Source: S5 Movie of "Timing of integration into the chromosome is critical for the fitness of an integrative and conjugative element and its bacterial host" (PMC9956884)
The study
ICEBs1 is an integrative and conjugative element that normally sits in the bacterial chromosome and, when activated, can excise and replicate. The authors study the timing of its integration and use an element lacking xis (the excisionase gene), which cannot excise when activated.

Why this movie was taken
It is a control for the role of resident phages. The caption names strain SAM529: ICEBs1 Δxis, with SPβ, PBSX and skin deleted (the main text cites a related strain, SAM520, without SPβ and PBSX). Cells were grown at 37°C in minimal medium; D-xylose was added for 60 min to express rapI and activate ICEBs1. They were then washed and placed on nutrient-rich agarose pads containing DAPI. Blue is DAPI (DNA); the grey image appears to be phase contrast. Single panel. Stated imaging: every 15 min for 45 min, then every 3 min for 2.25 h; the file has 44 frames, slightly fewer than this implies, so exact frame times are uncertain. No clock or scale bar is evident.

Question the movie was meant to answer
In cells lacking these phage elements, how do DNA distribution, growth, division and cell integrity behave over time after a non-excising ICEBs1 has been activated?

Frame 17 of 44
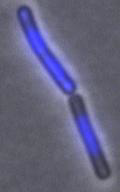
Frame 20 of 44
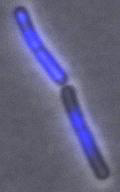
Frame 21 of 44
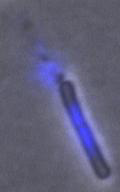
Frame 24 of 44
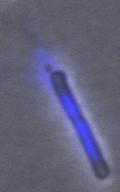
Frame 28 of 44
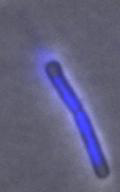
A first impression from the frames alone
All three cells that lyse first gain a compact polar DAPI patch set off from the main nucleoid by a DNA-poor band. Seen: a previously DNA-poor pole gains a rounded DAPI patch with a darker band between it and the nucleoid, in three cells and at three times. The patches appear roughly 4-8 frames before that cell's lysis. The survivor of the first lysis keeps both poles empty through frame 20 and lives on. The notes treat each patch alone and dismiss one precedent, but the same layout recurs in every death. Established: healthy nucleoids usually leave the poles relatively free of DNA, and the ICEBs1 conjugation machinery has been reported at cell poles. Inference: the patch could be over-replicated DNA around the trapped element (double-stranded, so DAPI-visible) held at polar transfer machinery. It could also be a leading origin region, a broken chromosome arm or a polar septum with trapped DNA. With three related cells, the link to death is only suggestive.

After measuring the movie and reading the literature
DNA-stained patches appear at cell ends before lysis
In 3 of 3 related bacteria followed until they burst after a trapped mobile element was switched on, a DNA-stained patch appeared at a previously empty cell end about 15 to 25 minutes earlier; two figures of the same paper show the same layout without naming it, and there is no healthy-cell control to show that it is linked to death.

First, what is missing: there is no DAPI movie of wild-type or uninduced cells, no tagged DNA and no membrane dye in this movie. So a link to death, and the patch's content, are untested.

In healthy Bacillus subtilis the nucleoid sits centrally and the poles hold little DNA. In this movie 3 of 3 cells that lyse, all of one lineage, first gain a separate DAPI patch at a pole that was DNA-poor. The first cell's outer pole is nearly empty to frame 13, fills diffusely at 15, and has a distinct peak in all of frames 16-20; the cell is gone at 21. The lower cell's far pole is empty for many frames, fills diffusely from about 32, and has a discrete patch at 36-40. The upper daughter's outer pole is a DAPI minimum to 35 and carries a spot at 39-43. Both last cells lyse at 44. The leads are 5, 8 and 5 frames, about 15-24 min.

Not all of this is clean. The lower patch merges with the nucleoid by 41-43. The third lies in debris. Lead times differ, and at the lower pole the detector also fires on the nucleoid's own end.

S4, the only other movie with visible DAPI, has end spots in at least one cell before it lyses, but its sampling is coarse and a long filament there shows none. S2 and S6 could not test it.

The paper already pictures the layout. In Fig 4C one cell goes from empty poles at T-12 to patches at both poles at T-9. S3 Fig has two polar patches flanking the nucleoid 3 min before propidium iodide uptake. The text calls such nucleoids abnormal, and Table 2 has no such class. The finding is in print as a picture; what is left is onset timing in three cells.

The mechanism is inference. The paper established that replication of the trapped element kills. DNA from an over-replicated, damaged chromosome spreading into the poles fits the diffuse filling seen in 2 of 3 cells and the one merger, and needs no tether to conjugation machinery. A polar septum remains a real rival: 2 of 3 patches stay separate, and in S3B the polar patches stay blue while the centre takes up propidium iodide. That is one cell in a colour merge. S6 Fig also shows rounded DAPI bodies near the ends of activated cells that have not lysed at 3 h, so the patch may not be specific to imminent death.

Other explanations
1. Over-replicated ICEBs1-proximal DNA held at polar conjugation machinery (first reader), about 10%. For: the first reader's prior that the machinery is polar, which I could not check. Against: no locus tag; patches at both poles and later merging need no tether.

2. Polar septum or sealed compartment trapping DNA, about 20%. For: mislocalised septa in 21-29% and guillotined chromosomes in 6-7% of affected cells; in S3B (1 cell) polar patches stay blue while the central nucleoid takes up propidium iodide; 2 of 3 patches here stay separate. Against: the gap nearly closes at the lower pole by f41; no polar constriction in phase; colour balance or incomplete dye entry could give the S3B picture.

3. DAPI entry or non-DNA staining in a failing cell, about 10%. For: overall DAPI rises with time. Against: cell 1 is still dark and lengthening when its patch appears, and pales and shrinks only at f20.

4. Display or debris artefact, about 5%. For: the paper states rolling-ball background subtraction for fluorescence images, which sharpens spots; patch 3 lies in debris. Against: 2 of 3 patches are away from debris and last 5 frames.

5. A common feature of growing cells unrelated to death: cannot be excluded without the missing control. S6 Fig has rounded DAPI bodies near ends of activated cells not yet lysed at 3 h, fate unknown.

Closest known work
PMC9956884 (source, opened) is nearest: the same layout is pictured in the phage-carrying parent (1 cell in S3A, 1 cell with patches at both poles in Fig 4C) but not named, counted or timed. What is left: onset times in 3 related cells of the phage-deleted strain.

PMC12591415 (opened, passages): hyper-initiation in B. subtilis gives DNA damage, depolarisation and lysis; a similar death course from another cause; no polar patch in the passages read.

PMC3715440 and PMC11841131 (opened, passages): lethal or SOS effects of ICEBs1; nothing on nucleoid shape or poles in the passages found.

PMC4595007 (opened, passages): large Ssb-GFP foci with a rolling-circle plasmid lacking sso; ssDNA foci, not polar DAPI patches.

PMC12462666, PMC10714372 (abstract openings only): DNA reorganisation or fragmentation after DNA damage.

The paper on a polar ICEBs1 conjugation protein was not in the open collection (id from memory).

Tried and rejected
- Debris overlay: rejected for 2 of 3 patches; contaminates the third.
- Repeated or spliced frames: none.
- Phase-pale pole as the cause: poles are slightly paler before the patch too.
- Detector hits at the lower pole at f5, f9, f30, f32-34: nucleoid ends.
- S6 as a DAPI control: the 16 frames viewed show phase and red only; its pixel values were lost when the printout was cut.
- Polar conjugation tether: no evidence for it here.
- Eight usable literature searches: no description of this layout in titles or openings.

